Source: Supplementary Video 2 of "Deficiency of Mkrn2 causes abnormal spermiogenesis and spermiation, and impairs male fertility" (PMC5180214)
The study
The authors made mice lacking Mkrn2 (makorin-2, a zinc finger protein) in the whole body and examined the males' testes and sperm. They also compared MKRN2 levels in sperm samples from fertile and infertile men.

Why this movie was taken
It is one of two videos cited together where sperm form and movement are described. The caption is only "Supplementary Video 2", so the sample is unsure: most likely sperm from an Mkrn2 knockout mouse, but a wild-type mouse or human patient sample cannot be excluded. For mice, sperm were released from the cauda epididymis into PBS at 37 °C for 15 min, and 20 µl was placed in an 80-µm-deep chamber for computer-assisted sperm analysis (IVOS analyzer); the movie probably comes from such a recording. Single greyscale panel with bright objects on a dark background; no fluorescent marker is mentioned. Frame interval and scale are not given.

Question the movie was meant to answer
Do the sperm in this sample move, what fraction of them, and how?

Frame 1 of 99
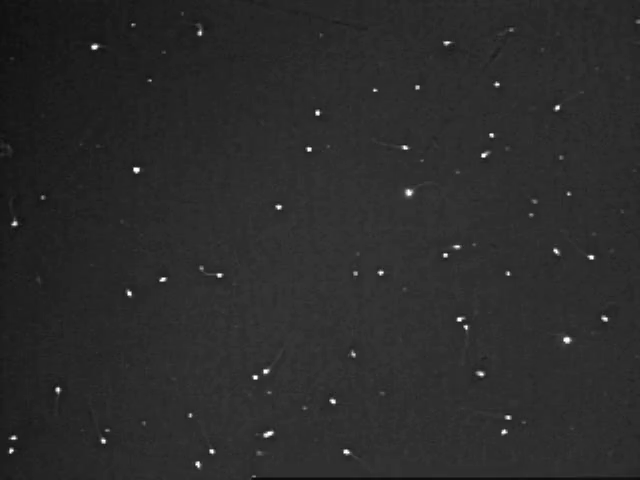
The system is a dilute suspension of sperm, probably mouse cauda sperm in a shallow chamber, though genotype and even species are not certain. Each sperm carries its DNA in a compact head, joined at the neck to a flagellum whose axonemal dyneins burn ATP to slide microtubule doublets and bend the tail. In mice, cauda sperm are stored quiescent and normally begin to swim once diluted. Plain PBS lacks the bicarbonate and sugars that support full activation, so vigorous hyperactivated beating would not be expected if it was used here. The recording asks how many of these flagella beat, and whether beating carries cells forward.

Several dozen compact bright bodies, probably mostly heads, lie scattered and mostly separate, without large clumps. About a dozen trail a faint flagellum, straight or gently curved and pointing in varied directions. One cell's curved tail links its brighter head to a second, dimmer body, perhaps a bent or coiled tail tip, a retained droplet or a chance neighbour. Many bodies show no tail: they could be detached heads or other particles, but thin flagella scatter little light and may lie out of focus. A curved tail may be beating or stiff, so this single frame cannot yet reveal motility.

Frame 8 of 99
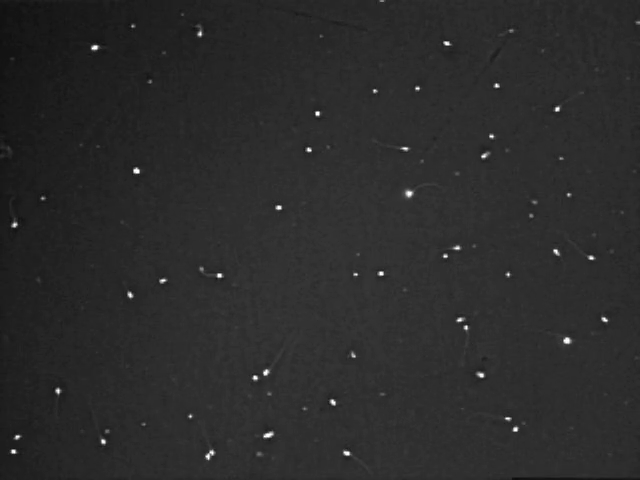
Only a small minority of these sperm are moving: two cells travel clearly while nearly all the others keep their places. Near the lower edge, one bright head climbs more than two head lengths, swinging from side to side, and ends touching a stationary, tailed neighbour. Another slips past just below a stationary sperm with a long trailing tail, gaining about two head lengths. Both take a slightly zigzag path, as expected when each flagellar bend swings the head sideways. They move toward broadly the same side, so their headings alone cannot exclude a drift of the fluid; the side-to-side swings fit swimming better. Their axonemes are probably beating, although their tails are not resolved. Both heads in the pair near the lower left corner also shift by less than a head length, and the head near the top jumps aside and returns, all weaker cases.

The visible tails on stationary sperm keep their curves, including the arched one near the centre and the hooked one linked to the dimmer body. Simple head adhesion would leave a tail free to wave, so these flagella look inactive rather than merely tethered. Their dyneins could be unactivated, short of ATP or structurally impaired, or the cells dead; slow beating is not yet excluded.

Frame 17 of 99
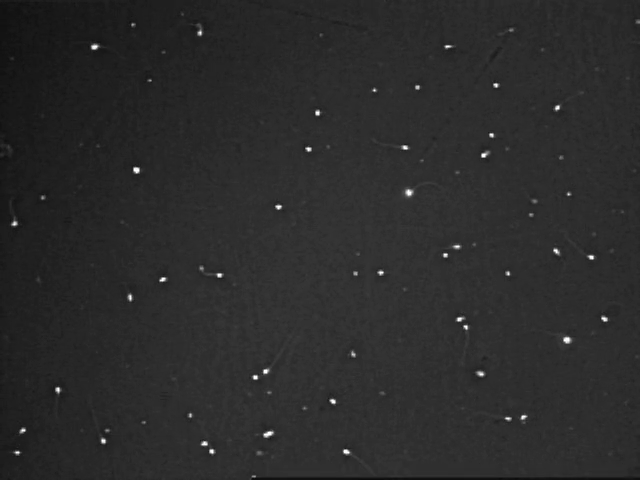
A small minority of sperm keep swimming, but much of their head motion goes sideways. Near the lower edge, one head repeatedly swings toward and away from its stationary neighbour while edging about two head lengths past it. Its curvilinear path is therefore clearly longer than its net advance. The swimmer beside the sperm with a long trailing tail also climbs in a zigzag, and the upper cell of the lower-left pair, tentative before, now advances visibly. All three trend toward the same side, so a weak drift could add to their progress, but their repeated head swings still point to beating.

This fits axonemes that recoil the head with each bend and push the cell forward in between. Without a frame interval, beat frequency and speed stay unknown.

The head near the top, the head on the left and the lower cell of the lower-left pair each shift by just over half a head length. For the last two this could be slow forward creep or weak non-progressive beating. Most sperm remain fixed, and the central arched tail largely keeps its bend, so immotility still dominates.

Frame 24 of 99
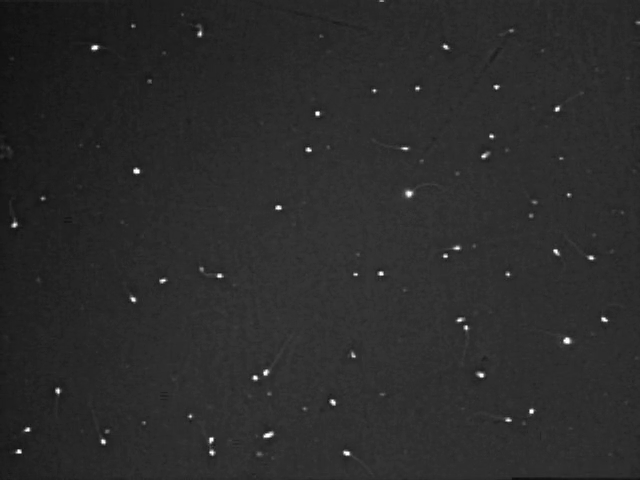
The same three cells account for nearly all the progression. The swimmer beside the long-tailed sperm zigzags clear of it by about two head lengths. The upper cell of the lower-left pair gains only about one, mostly in a single step. The head near the lower edge meets its stationary neighbour again, overlaps it, then swings off. The neighbour barely moves, so this looks like a passing encounter rather than adhesion.

The left-hand head, tentative before, turns from upright to oblique while moving about half a head length. It uncovers a faint mark behind it, which may be a piece of its tail or a separate body it had been covering. The head near the top reorients in place. Weak flagellar bending against drag or a tether would probably do this, although passive turning remains possible.

The other sperm share only a tiny common shift of the whole field, and their visible tails hold their bends, strengthening the case for inactive axonemes in the majority. No previously still cell has clearly started to swim.

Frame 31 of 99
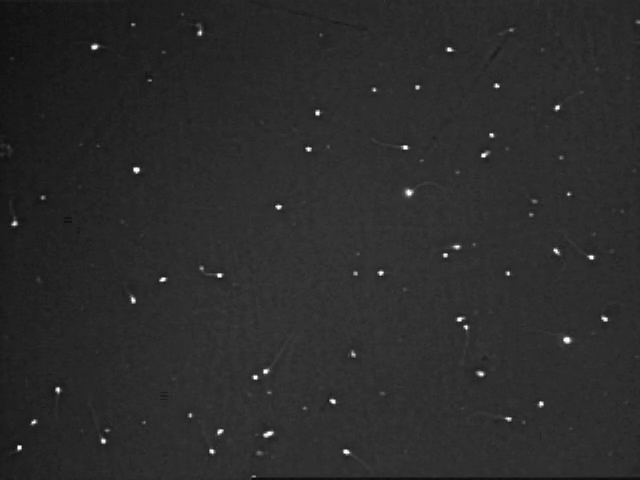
The three progressive sperm keep swimming, so their flagella are delivering thrust rather than just shaking the heads. The cell that had overlapped a stationary neighbour swings sideways, then pulls clear by about two head lengths, leaving that neighbour in place. This confirms a passing encounter without adhesion. The swimmer beyond the long-tailed sperm advances a similar distance, and the upper lower-left cell gains somewhat less. Their average headings are now nearly parallel. Drift or a shared response to slow flow could therefore contribute, although regular head swings still show that the flagella beat.

The left-hand head turns back from oblique toward upright with little travel in this interval. It has nevertheless moved more than a head length since the start, so its swings accompany a slow creep that weak flagellar bending would produce better than one-way passive rotation. The head near the top turns and shifts by nearly a head length, though not on a sustained path. The lower cell of the lower-left pair also shifts slightly, mostly sideways.

The remaining sperm hold their positions and tail bends, so the motile fraction remains small.

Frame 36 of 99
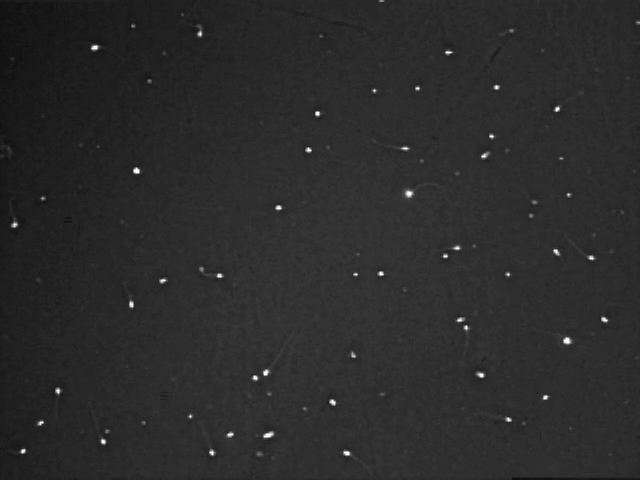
A few more sperm show signs of flagellar thrust, but the motile group stays small. The left-hand sperm creeps over half a head length while turning from oblique to nearly upright, continuing its slow travel. The faint mark behind it does not move with the head, so it is not a reliable guide to the tail. The lower cell of the lower-left pair edges forward by most of a head length and shows a short, faint tail behind it, so it is probably a second slow swimmer.

The head near the top swings sideways by about a head length and then returns. This weakens my suggestion of propulsion and fits a bending flagellum on a tethered cell.

The three established swimmers each gain between one and nearly two head lengths. The one that left its stationary neighbour moves mostly sideways here, so its bends continue to produce recoil as well as thrust. Most other sperm share only a slight common field shift, leaving no new sign of activation in the immotile majority.

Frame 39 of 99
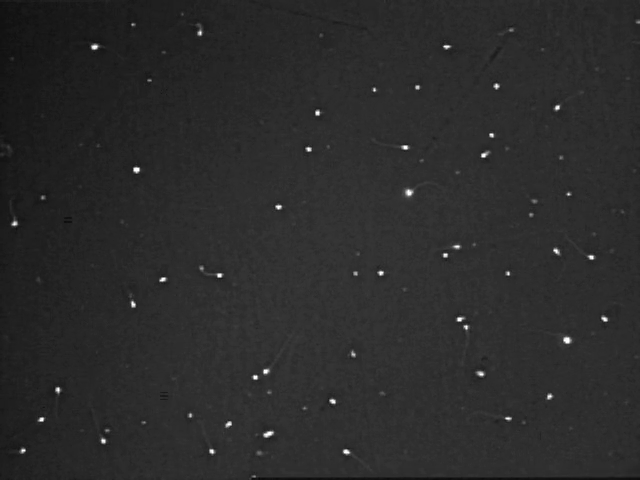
The established swimmers keep converting flagellar bends into thrust. The sperm that left its stationary neighbour swings toward one side of its path for three frames, with its head tilting along the way, and shifts by more than one and a half head lengths. About one head length of that is forward. The swimmer beyond the long-tailed sperm gains over half a head length along a zigzag, and the upper lower-left cell gains slightly less, mostly in one early step.

The head near the top swings to one side and back and ends about a head length from where it was, but still inside the area it has already covered. Rocking on a tether therefore remains the better reading. The left-hand sperm tilts from nearly upright back to oblique with little advance. Its repeated reversals fit a slowly bending flagellum better than passive rotation.

The lower cell of the lower-left pair pauses over these three frames, which is too short a time to judge a slow swimmer. The remaining sperm hold their positions and tail bends.

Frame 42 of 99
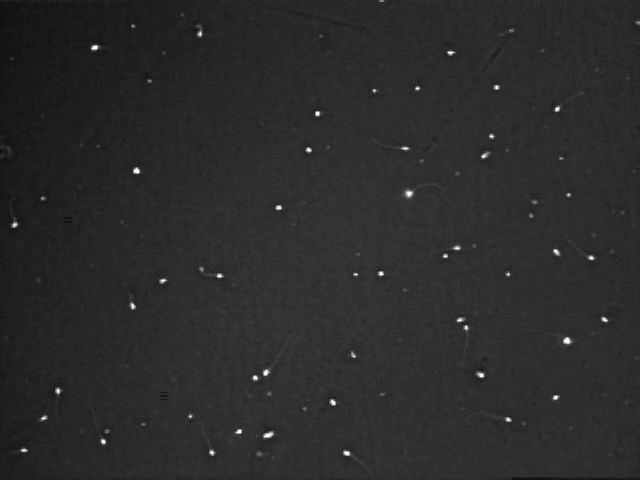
The sperm with the most vigorous head motion, the one that passed its stationary neighbour, spends much of its effort sideways. It sidesteps by more than a head length in one abrupt step while its head tilts the other way. It then works forward over the next two frames, but most of its shift of about two head lengths is lateral. This is the opposite swing to the last interval, as alternating flagellar bends recoiling the head would produce.

The swimmer beyond the long-tailed sperm advances about a head length on a straighter path. The upper lower-left cell gains about half, with a long, faint flagellum now visible behind it. That places its thrust at the rear, as in normal head-first swimming.

The left-hand sperm swings from oblique to upright and back with almost no advance in these three frames. The head near the top swings aside and then returns by about a head length toward where it was three frames earlier. That reversal favours rocking on a tether over propulsion. Most other sperm stay still with unchanged tail bends.

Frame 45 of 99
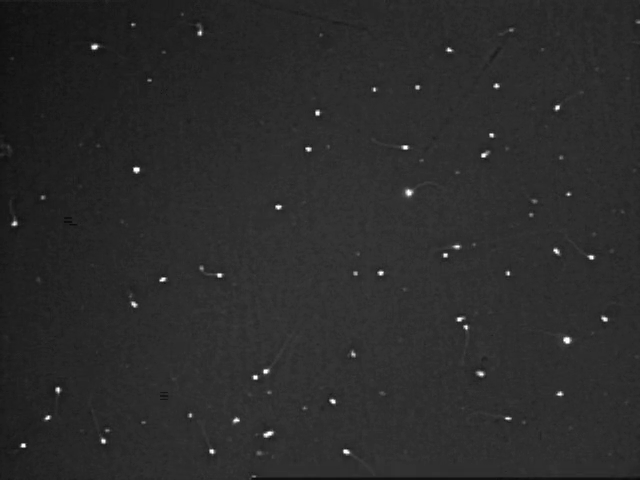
The same few flagella keep working, with much of their output still recoiling the head. The sperm that passed its stationary neighbour swings more than a head length to one side in one step, then moves back across and forward over the next two frames. Its head tilts one way and then the other, and it shifts by almost two head lengths, about half of it forward. It has now spent three frames on each side of its path in turn, a to-and-fro that fits alternating bends.

The swimmer beyond the long-tailed sperm and the upper lower-left cell each gain somewhat under one head length, the latter fairly steadily. The head near the top slips back by less than half a head length, so it is still rocking about one place. The left-hand sperm mainly tilts in place.

The lower cell of the lower-left pair shifts by more than half a head length across its tail axis. On a cell that has been creeping forward, this is probably the sideways swing of a slow beat.

Most others remain immotile.

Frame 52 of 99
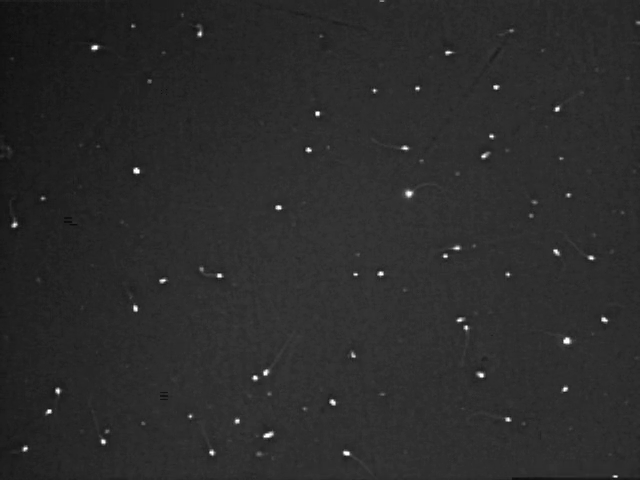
Beating flagella do not always show their thrust over a short window. The sperm that passed its stationary neighbour, the most vigorous so far, sidesteps by over a head length, loops back and ends almost where it began, its head tilting throughout. Part of this is a backward swing at the end, and its average path still edges forward by about a head length. The swimmer beyond the long-tailed sperm zigzags forward by nearly one and a half head lengths, and the upper lower-left cell gains a similar amount, partly in one late step.

The left-hand sperm straightens from oblique to upright and creeps over half a head length. This supports weak propulsion rather than swinging in place.

The lower cell of the lower-left pair moves about half a head length, partly away from the faint tail visible behind it, as slow, weak thrust would produce. The head near the top mostly shifts and tilts locally, without clear sustained progress.

A new head appears at the lower edge near the right corner in the last frame. Tails on the still sperm, including the central arch, keep their bends, so most remain immotile.

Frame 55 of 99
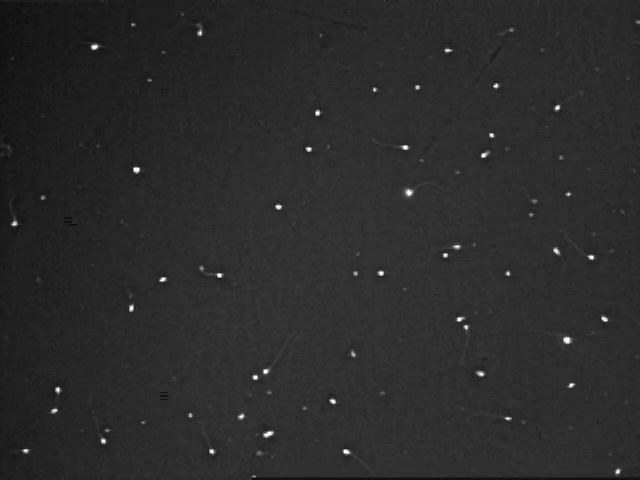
The most vigorous sperm, the one that passed its stationary neighbour, moves forward again. After nearly standing still, it zigzags forward by about one head length while its head tilts from side to side. The swimmer beyond the long-tailed sperm gains slightly more, swinging aside first and then jumping forward in one step. The upper lower-left cell advances evenly by about one head length toward the faint tail of an unmoving sperm.

The left-hand sperm swings its head sideways by over half a head length. The faint mark behind it stays fixed, as it has while the head moved away, so it is probably a separate dim body and says nothing about bending at the neck. The lower cell of the lower-left pair also moves across its tail axis, again as a slow sideways swing.

The newcomer at the lower edge near the right corner moves inward by most of a head length, close to the pace of the established swimmers. Most other sperm stay put, so the motile minority probably grows by one.

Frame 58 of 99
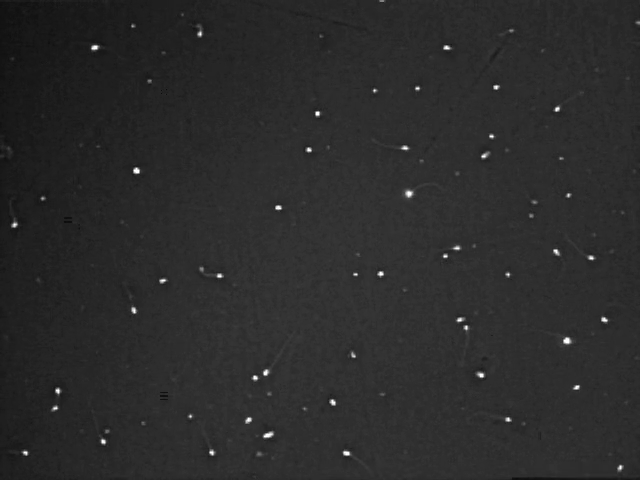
The working flagella keep turning bends into net progress. The most vigorous sperm, the one that passed its stationary neighbour, sidesteps by over a head length in one step, then works forward over the next two frames, its head ending tilted. This again fits strong lateral recoil with forward thrust. The swimmer beyond the long-tailed sperm gains about one head length, mostly in one step, and the upper lower-left cell closes on the still sperm's faint tail by roughly half.

The head near the top rocks from side to side and ends over half a head length away, still within the small area it has occupied for many frames, so tethered beating explains it better than propulsion. The left-hand sperm turns oblique and creeps forward by about half a head length, leaving the faint, fixed mark further behind. The newcomer near the lower right corner moves almost a head length further inward, supporting genuine swimming.

The remaining sperm, including the arched-tailed one, keep their positions and bends.

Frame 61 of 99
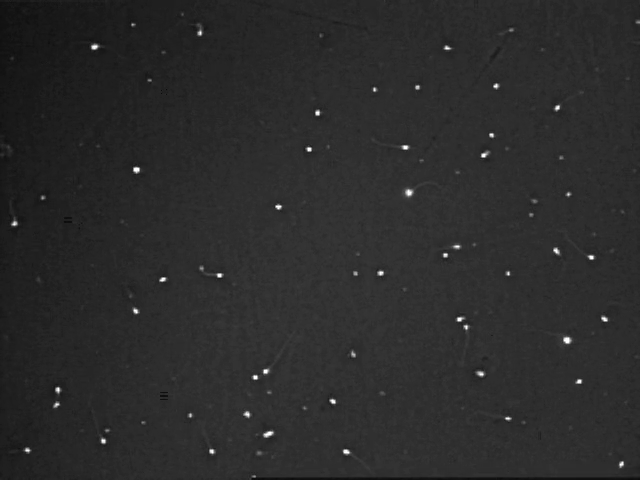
The working flagella still swing their heads as they push. The most vigorous sperm, the one that passed its stationary neighbour, swings aside by over a head length and turns nearly upright in one step, then swings back, ending almost one head length away. The swimmer beyond the long-tailed sperm covers about the same distance in a single step, then slips sideways by about half a head length. Alternating bends would produce both patterns, so the jumpy look need not mean that thrust comes in bursts. The upper lower-left cell moves mostly late, closing on the still sperm ahead.

Its lower partner advances about half a head length, head first with a faint tail behind it, which supports weak propulsion. The left-hand sperm creeps slightly less, and the lower-right newcomer zigzags inward.

The head near the top swings aside and returns without net gain, again as a beating but tethered cell would. Most other sperm stay immotile with fixed tail bends.

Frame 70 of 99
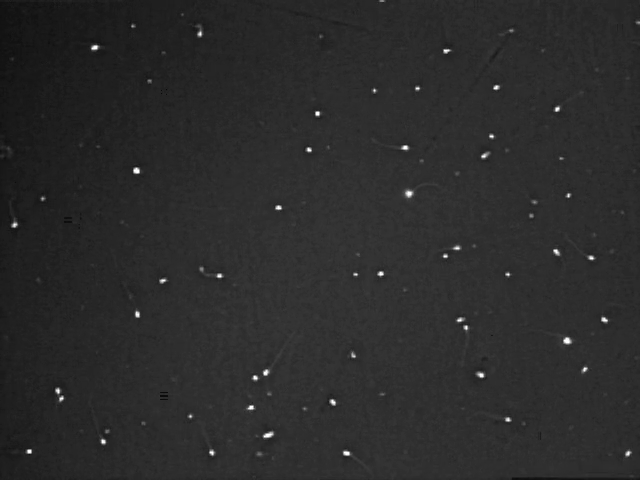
Over this longer interval the established swimmers progress at a steady pace, because several swings average out. The swimmer beyond the long-tailed sperm and the newcomer near the lower right corner each zigzag forward by about two and a half head lengths. The newcomer is therefore now an established progressive swimmer.

The cell with the most vigorous head swings sidesteps by over a head length, swings back, then climbs with its head briefly upright. It nets about one and a half head lengths, so larger lateral recoil goes with slower net progress.

The upper lower-left cell climbs by a similar amount to touch or overlap the still sperm ahead. That neighbour keeps its place, and adhesion cannot yet be told from passing.

The left-hand sperm straightens from oblique to upright while creeping about half a head length, again favouring weak propulsion. The head near the top rocks without secure progress. Most other flagella, including the central arch, remain inactive.

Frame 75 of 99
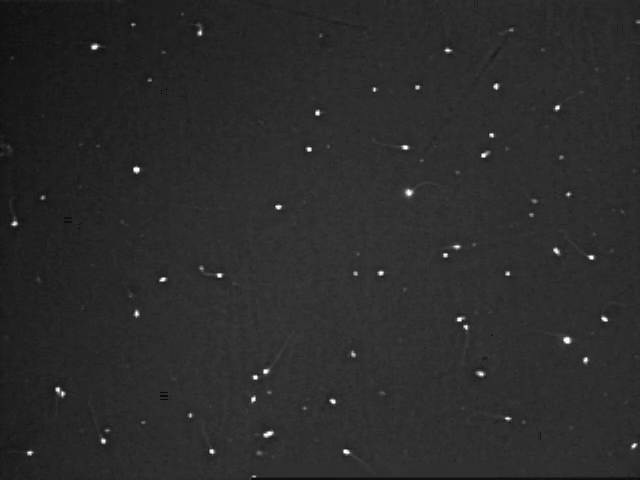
The motile minority keeps swimming, and the upper lower-left cell answers one question from the last interval. It slides from just below the still sperm to alongside it, by most of a head length, and the neighbour keeps its place. Passing contact is therefore more likely than firm adhesion, though the cell has not yet pulled clear.

The most vigorous sperm first slips slightly backward and sideways, then swings back across and climbs over the last frames, gaining little more than one head length. Recoil still takes much of its flagellar output. The swimmer beyond the long-tailed sperm gains about one and a half head lengths along a zigzag. The lower-right swimmer also advances by about one and a half, now toward the side edge.

The left-hand sperm changes tilt with almost no travel, a pause in a cell that has crept more than three head lengths since the start. The head near the top makes no secure progress, as throughout. Otherwise, tails such as the central arch hold their bends, and no still sperm clearly starts swimming.

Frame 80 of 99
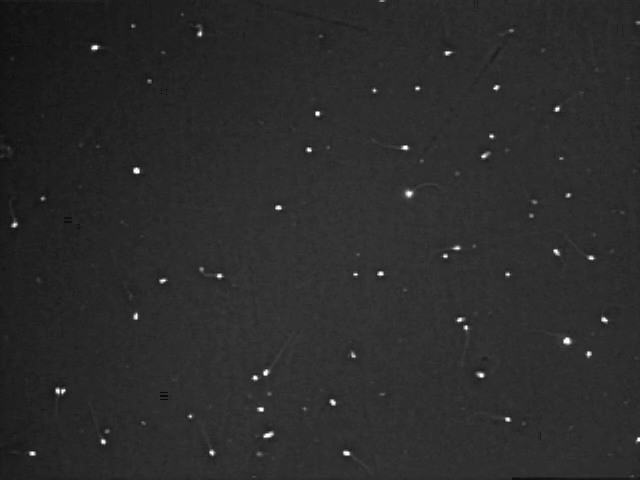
The same few flagella produce thrust, and the clearest sideways recoil is in the swimmer just below the still pair that includes a long, straight tail. Its head swings away from that pair, returns over two frames, then swings away again as it tilts, and ends about two head lengths away, mostly sideways. This fits alternating bends caught at opposite ends of the swing. The swimmer toward the right side climbs more evenly, by over one head length. The lower-right newcomer moves a similar distance and is now leaving at the side edge.

The upper lower-left cell draws level with the still sperm and a narrow gap opens between them, strengthening passing contact over adhesion. Its lower partner and the left-hand sperm each creep less than half a head length, so weak propulsion remains plausible in both.

The other sperm share only a slight field shift, which also brings a head into view at the top edge. Their tails keep their bends, so the majority remains immotile.

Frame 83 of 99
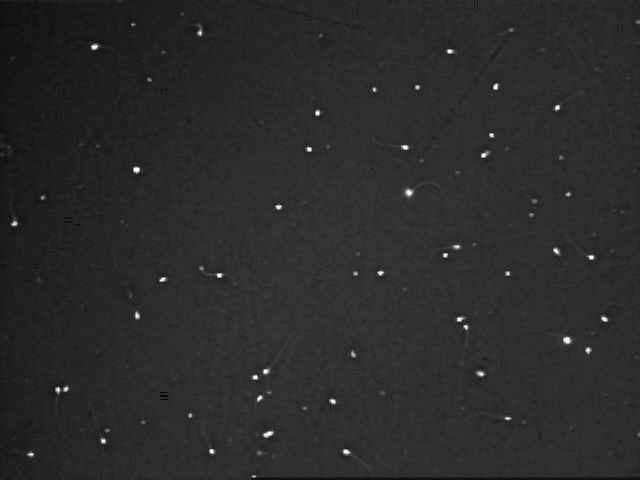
The most vigorous sperm now swings back the other way. Just below the still pair with the long tail, it moves nearly two head lengths toward that pair. It swings aside, then across, then partly back, with its head tilting one way and then the other, and about one head length of this is forward. This fits alternating bends that recoil the head while pushing it forward. The swimmer toward the right side gains about half a head length over these three frames, too short a time to show a real slowing. The lower-right swimmer has almost left view.

The upper lower-left cell now shows a narrow gap from the still sperm, which makes firm adhesion unlikely. Its lower partner drifts slightly sideways and back toward its faint tail, as the return half of a slow swing would do. The left-hand sperm tilts and inches forward, and the head near the top bobs aside with little gain. Other sperm, including the central arched one, keep their tail bends and stay immotile.

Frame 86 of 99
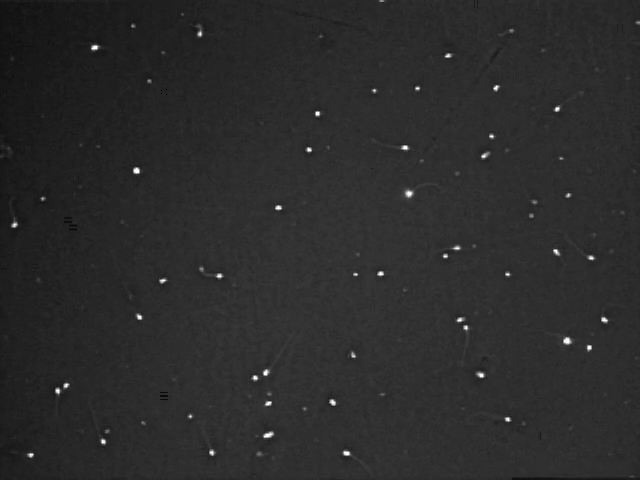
The most vigorous sperm gains almost no ground in this short interval because it is in the sideways part of its swing. Just below the still pair, its head moves more than one head length sideways and slips slightly back, tilting from one oblique angle to the opposite one before levelling. This fits alternating bends whose recoil hides the thrust over a few frames. The swimmer toward the right side gains over half a head length, mostly in one step.

The upper lower-left cell climbs past its still neighbour by most of a head length. The heads are still close, but this continued sliding argues against firm adhesion. Its lower partner shows no clear independent movement.

The head near the top sidesteps and moves over half a head length, to the far end of its usual rocking range. The left-hand sperm turns from upright to oblique with little travel. The lower-right swimmer has left view. Otherwise, tail bends hold and no still sperm clearly starts swimming.

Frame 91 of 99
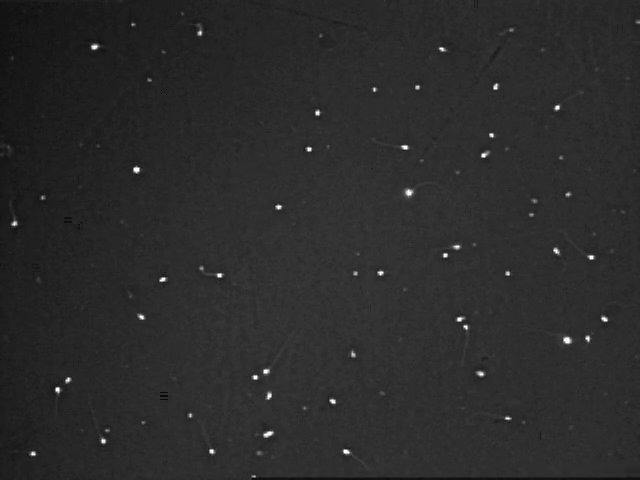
The motile minority keeps swimming. The head near the top makes one of its largest swings, nearly one and a half head lengths in one direction. It starts from the far end of its range and ends close to positions it reached long before, so this is a wide rock of a beating flagellum and not yet proof of propulsion.

The most vigorous sperm again sidesteps back and forth with little gain, then moves forward late, netting about one head length. It ends touching or overlapping a dim, still body, so its upright appearance may not be tilt alone. The swimmer toward the right side gains about one and a half head lengths, close to its usual pace. It now bends its path back toward the opposite side, a turn made by no other swimmer. The upper lower-left cell climbs further past its still neighbour, now almost excluding firm adhesion.

Its lower partner and the left-hand sperm each creep almost half a head length, as weak flagellar thrust would produce. Elsewhere, tails such as the central arch hold their bends, so most sperm remain immotile.

